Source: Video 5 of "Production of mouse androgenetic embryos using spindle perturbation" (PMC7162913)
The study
The authors treat mouse oocytes arrested at metaphase of the second meiosis with low doses of nocodazole, a drug that destabilises microtubules, and test what this does to the spindle, the chromosomes and the division that follows fertilization or artificial activation.

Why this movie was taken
It is the drug-treated counterpart of a control movie with the same markers. The oocyte was injected with mRNAs for Histone H2B-mRFP1 (magenta, chromosomes) and EGFP-PRC1 (green; PRC1 is a microtubule-bundling protein that works at the spindle midzone in anaphase). It was activated without sperm in strontium medium containing 0.08 µg/ml nocodazole. Single panel, spinning-disk confocal; z-stacks of 16 planes, 1 µm apart, were collected, but how they are displayed is not stated. The printed clock (hr:min) runs from 00:00 to 01:50 over 23 frames, so about 5 min apart; whether 00:00 is exactly the moment of activation is not stated. No scale is given for the movie.

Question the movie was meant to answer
In an activated oocyte under low-dose nocodazole, where is EGFP-PRC1 over time relative to the chromosomes, and how do the chromosomes behave?

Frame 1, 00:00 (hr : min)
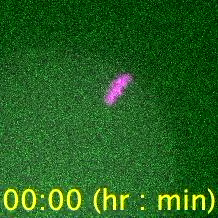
The mouse egg is held at metaphase II, its chromosomes still aligned: H2B-mRFP1 marks one compact bar, a metaphase plate seen roughly edge-on, with no split into two sets. EGFP-PRC1 is diffuse in the cytoplasm, with no convincing enrichment on or beside the plate. That fits what is known from other dividing cells, where some PRC1 bridges metaphase microtubules but most gathers at the midzone only when CDK1 activity falls and PRC1 is dephosphorylated [PMC8500333]. The signal fades to one side of the plate, so the chromosomes probably lie near the cortex, as is usual for this eccentric spindle, although no sharp cell edge is visible.

Normally, cytostatic factor keeps the anaphase-promoting complex in check. Strontium mimics the sperm's calcium signal, cyclin B and securin are destroyed, and sister chromatids separate. PRC1 then gathers between them, building the midzone that helps position and complete cytokinesis, which discards one set into a small second polar body.

Low-dose nocodazole tests how far this programme depends on robust microtubules. The aligned plate implies that enough kinetochore attachment persists to hold the chromosomes together here, but microtubules are unlabelled, so spindle size and integrity cannot be judged. The open questions are whether the sisters separate, and where PRC1 goes if they do.

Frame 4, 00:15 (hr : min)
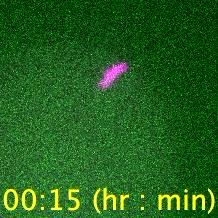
The chromosomes are still a single set after 15 minutes: H2B-mRFP1 shows one continuous mass, with no gap that would mark sister chromatids moving apart. EGFP-PRC1 also stays diffuse, with no band on or beside the chromosomes, so there is no sign yet of a midzone. Both observations fit an egg that has not visibly entered anaphase, probably because the calcium signal has yet to bring CDK1 activity down far enough and trigger cohesin cleavage. An early separation too small to resolve remains possible.

The plate is not static. It turns gradually by roughly 10 degrees, and by 00:15 it looks slightly shorter and bent, with an offset end, rather than a straight bar. Weakened microtubules may be holding the chromosomes in line less firmly, but a tilt of the plate relative to the viewing axis would look similar. The plate also shifts by about a third of its length toward the cell margin while the egg's outline hardly moves, so drift of the whole egg does not explain it. Rolling of the egg could, so it is not yet evidence of chromosome transport.

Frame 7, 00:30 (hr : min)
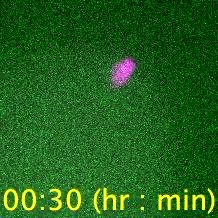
The chromosomes become a slightly broader, shorter mass. H2B-mRFP1 widens by about a quarter across the plate's short axis and shortens by about an eighth along its length. Most of the widening comes in the last five minutes, and the flank facing the brighter cytoplasm becomes dimmer and more diffuse. No gap divides the mass, so separation of sister chromatids is not established.

Broadening along the presumed spindle axis is what early anaphase would produce if cohesin has been cleaved and weakened microtubules pull sisters apart only slightly. The shortening fits better with chromosomes slipping out of alignment or with the plate tilting, since it also turns by roughly another 15 degrees.

EGFP-PRC1 remains diffuse, with no band within or beside the chromosomes. If anaphase has begun, PRC1 has not yet gathered detectably on midzone microtubules; if it has not, CDK1 probably still restrains PRC1. Clear separation or PRC1 recruitment would decide between these.

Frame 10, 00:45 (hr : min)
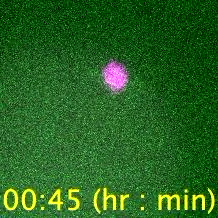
The egg is probably entering anaphase: PRC1 begins to gather over the chromosomes just as they open into a broad oval. EGFP-PRC1 over the mass rises above its earlier level at 00:35 and keeps rising to 00:45, mostly as a diffuse haze over the part facing the brighter cytoplasm. No midzone band is visible. Falling CDK1 activity would release PRC1 to bind microtubules in this way, which implies that some survive the drug.

The chromosomes remain one set. H2B-mRFP1 is a narrow mass at 00:35, then more than a third wider by 00:40, staying broad and bright at 00:45 with no central gap. In an undrugged egg from the same study, the plate broadens similarly in the frame before two sets part, so sister chromatids may have been released here too, with weakened microtubules unable to pull them into distinct groups.

A turn of the plate toward a more face-on view remains possible. Total H2B-mRFP1 signal rises by more than half, more than spreading of the same chromatin explains, so some change in orientation or focus is likely.

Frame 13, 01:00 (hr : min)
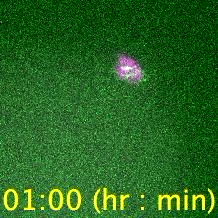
The egg has now probably left metaphase, and it is moving its undivided chromosomes outward. The chromosome mass lies mostly inside the egg's outline at 00:45, straddles it by 00:55, and is largely beyond the line of the neighbouring surface by 01:00. That suggests that a cortical protrusion is forming around it. In other mouse eggs the cap over the chromosomes protrudes after activation, even with the spindle disrupted by nocodazole [PMC3179692].

PRC1 meanwhile condenses from a diffuse haze onto distinct structures among the chromosomes. EGFP-PRC1 nearly doubles over the mass from 00:45, forming weak patches near a notch at 00:55, then one bright, short streak and a fainter patch beside it by 01:00. Falling CDK1 activity probably lets PRC1 bundle antiparallel microtubules that survive the drug.

The chromosomes have not parted into two clear sets. H2B-mRFP1 becomes dimmer and uneven from 00:50, notched and lobed by 00:55, while the mass stays about as long as before. Sister chromatids may have been released but barely pulled apart. PRC1 lying above or below the chromosomes would look the same if planes are projected.

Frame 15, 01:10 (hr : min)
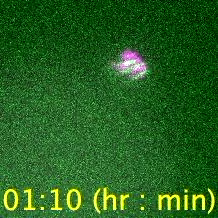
The egg is now very probably in anaphase, but it rearranges its chromosomes into uneven, poorly spaced lobes instead of two clear sets, while carrying all of them outward. By 01:05 the entire mass lies beyond the line of the neighbouring egg surface, and it is farther out at 01:10, consistent with a growing protrusion that takes in every chromosome.

PRC1 strengthens steadily, and at 01:10 it spreads into several oblique streaks. The strongest lies beneath a compact, bright H2B-mRFP1 lobe on the side away from the brighter cytoplasm. Others run between and below the remaining chromosomes, which form a thin arm to one side and a larger lobe on the other.

This strengthens the case that CDK1 activity has fallen and that PRC1 is bundling surviving microtubules. An undrugged egg from the same study forms one PRC1 band between two well-separated sets; several bundles suggest that weakened microtubules overlap locally, without one coherent spindle axis. The mass lengthens only modestly, mainly as the arm appears, so any force separating sisters has moved them a short distance. A tilted or projected spindle could exaggerate the number of lobes, and individual sisters cannot be followed.

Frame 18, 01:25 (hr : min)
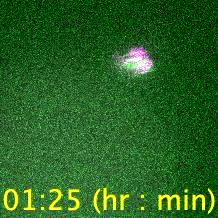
PRC1 is consolidating: the oblique bundles seen at 01:10 become less distinct, and by 01:25 EGFP-PRC1 is about a third stronger and forms one broader, brighter patch with a core containing little H2B-mRFP1. PRC1 is probably still accumulating as CDK1 activity stays low, cross-linking neighbouring short microtubules into one compact array. Rotation that stacks separate bundles along the line of view could also make them appear merged.

The chromosomes remain packed around this array. One H2B-mRFP1 lobe sits on the outer side, away from the bulk cytoplasm, a larger one lies to the side and below, and the thin, dim arm persists. The mass keeps nearly the same length. Anaphase regulation therefore seems to proceed while sister separation fails: the weakened microtubules can recruit PRC1, but probably cannot slide apart or elongate enough to drive two sets away from each other.

The outward movement stops at about 01:15, and the whole mass then stays beyond the line of the neighbouring egg surface. This fits chromosomes held together in a protrusion, whose force probably comes from the cortex rather than from spindle elongation. No furrow at its base can be made out in the faint cytoplasmic signal.

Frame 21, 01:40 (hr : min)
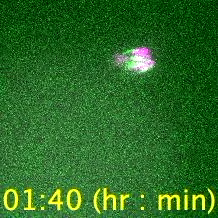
The egg is arranging its anaphase microtubules as several bundles between chromosome clusters, still without one midzone separating two sets. EGFP-PRC1 gains a thin oblique streak beside the outer lobe, running toward the small side arm; it starts as a faint patch at 01:30 and is distinct by 01:40. The central PRC1 patch resolves into two bands around a narrow seam, so it is probably made of neighbouring bundles. Overall PRC1 enrichment has levelled off, suggesting that existing bundles are being rearranged more than new PRC1 is being recruited.

H2B-mRFP1 shows the outer lobe brighter and smoother-edged, while the arm rounds into a small, dim cluster partly set off from the rest. Chromosomes may be clumping locally, perhaps because each group organises its own microtubules; DNA-coated beads alone can induce spindles in mouse eggs [PMC3179692]. Slight rotation could also sharpen these outlines.

The whole mass lengthens by about a tenth and narrows slightly. PRC1 has therefore been enriched for about an hour with only weak elongation, consistent with short or misaligned overlaps. All the chromosomes remain beyond the line of the neighbouring egg surface, as in a protrusion, but no furrow or closed polar body can be made out.

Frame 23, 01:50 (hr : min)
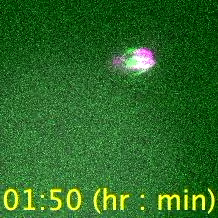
The egg reaches the end of the recording with all its chromosomes displaced outward together, arranged very unequally, and PRC1 lying between and around the groups. The small H2B-mRFP1 cluster sits slightly farther from the main mass, still linked to it by dim signal, while the outer lobe and its neighbour join into one continuous cap. The broad PRC1 patch now has a chromosome-poor end facing the small cluster. PRC1 also edges both flanks: the streak by the outer lobe brightens at 01:45 then broadens, and a thin one on the opposite side is distinct by 01:50.

The mass lengthens by about another tenth. Surviving microtubules are probably still being bundled, perhaps pushing a few chromosomes away, but not separating two equal sister sets. Rotation could produce part of this. The central seam seen at 01:40 has gone by 01:50, so the number of bundles is uncertain.

Over the movie, PRC1 recruitment supports anaphase entry despite failed orderly segregation. The whole mass, small cluster included, remains beyond the line of the neighbouring egg surface, consistent with one protrusion holding all the chromosomes. Whether it closes as a polar body or is drawn back is not shown.

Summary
In a metaphase II egg, cyclin B-CDK1 is thought to limit PRC1's bundling of antiparallel microtubules. Activation lowers CDK1 activity and cleaves cohesin, so sister chromatids can separate and PRC1 can build the midzone between them. Here the chromosomes begin as one compact plate near the cortex with PRC1 diffuse (00:00). The plate turns and, by 00:40, broadens without a gap, through early separation, loosening or a change of view. PRC1 starts to gather over the chromosomes at about 00:35 to 00:40 and forms a short streak by 01:00, the best evidence for anaphase entry. Between about 00:50 and 01:15 the whole chromosome mass moves outward past the line of the egg surface and stays there, probably in a cortical protrusion. PRC1 lies in several oblique bundles at 01:10 and a broad patch by 01:25, then levels off. At 01:50 a small chromosome cluster sits beside a large cap, with PRC1 between them and along both flanks. The chromosomes never form two equal, well-spaced sets. Probably, surviving microtubules recruit PRC1 but cannot elongate into one effective spindle, while the cortex still protrudes. No furrow or closed polar body can be made out.

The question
The movie answers most of it. PRC1 is diffuse through 00:30, a weak haze over the chromosomes from about 00:35 to 00:40, in distinct structures among them at 01:00, strongly concentrated there at 01:25, and between and beside unequal chromosome groups at 01:50. The chromosomes lose their plate arrangement, fail to form two orderly sets in view, and move outward as one mass. In the study's undrugged egg with the same markers, two sets part within about 5 min of broadening, to roughly three plate lengths, with a single PRC1 band between them. Whether sister chromatids separated here is unresolved, because individual chromosomes cannot be followed and the spindle may be tilted or projected. Without labelled microtubules, PRC1 only implies that bundles exist. One egg of each kind cannot establish how regularly nocodazole causes this pattern, and the recording ends before it is clear whether the protrusion closes.

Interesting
PRC1 begins to gather at about the time the chromosomes broaden, as if both followed the same fall in CDK1 activity and activation of separase, but distinct bundles appear only about 20 minutes later. Weakened microtubules may offer too little overlap at first. Confidence is moderate for the timing, low for the cause, because rotation could also broaden the plate. A separase sensor, labelled kinetochores and 3D imaging would test this.

The whole chromosome mass moves outward by nearly a plate length although its parts barely separate. Protrusion may therefore be driven by cortical actomyosin rather than by spindle elongation: in mouse eggs cap protrusion survives nocodazole [PMC3179692], although in meiosis I oocytes sustained protrusion needed a spindle [PMC6168559]. If it closed, the egg could lose all its maternal chromosomes. Confidence is moderate for the movement, low for the force. Labelled actin and membrane, with myosin or formin inhibition and longer imaging, would test it.

PRC1 persists for over an hour and later edges the chromosome flanks. The flank streaks may be peripheral bundles able to signal to the cortex, despite poor segregation. Confidence is moderate for the location, low for function. Tubulin, Aurora B and active RhoA reporters, with PRC1 depletion and a microtubule-binding mutant, would test whether these bundles prompt a furrow.

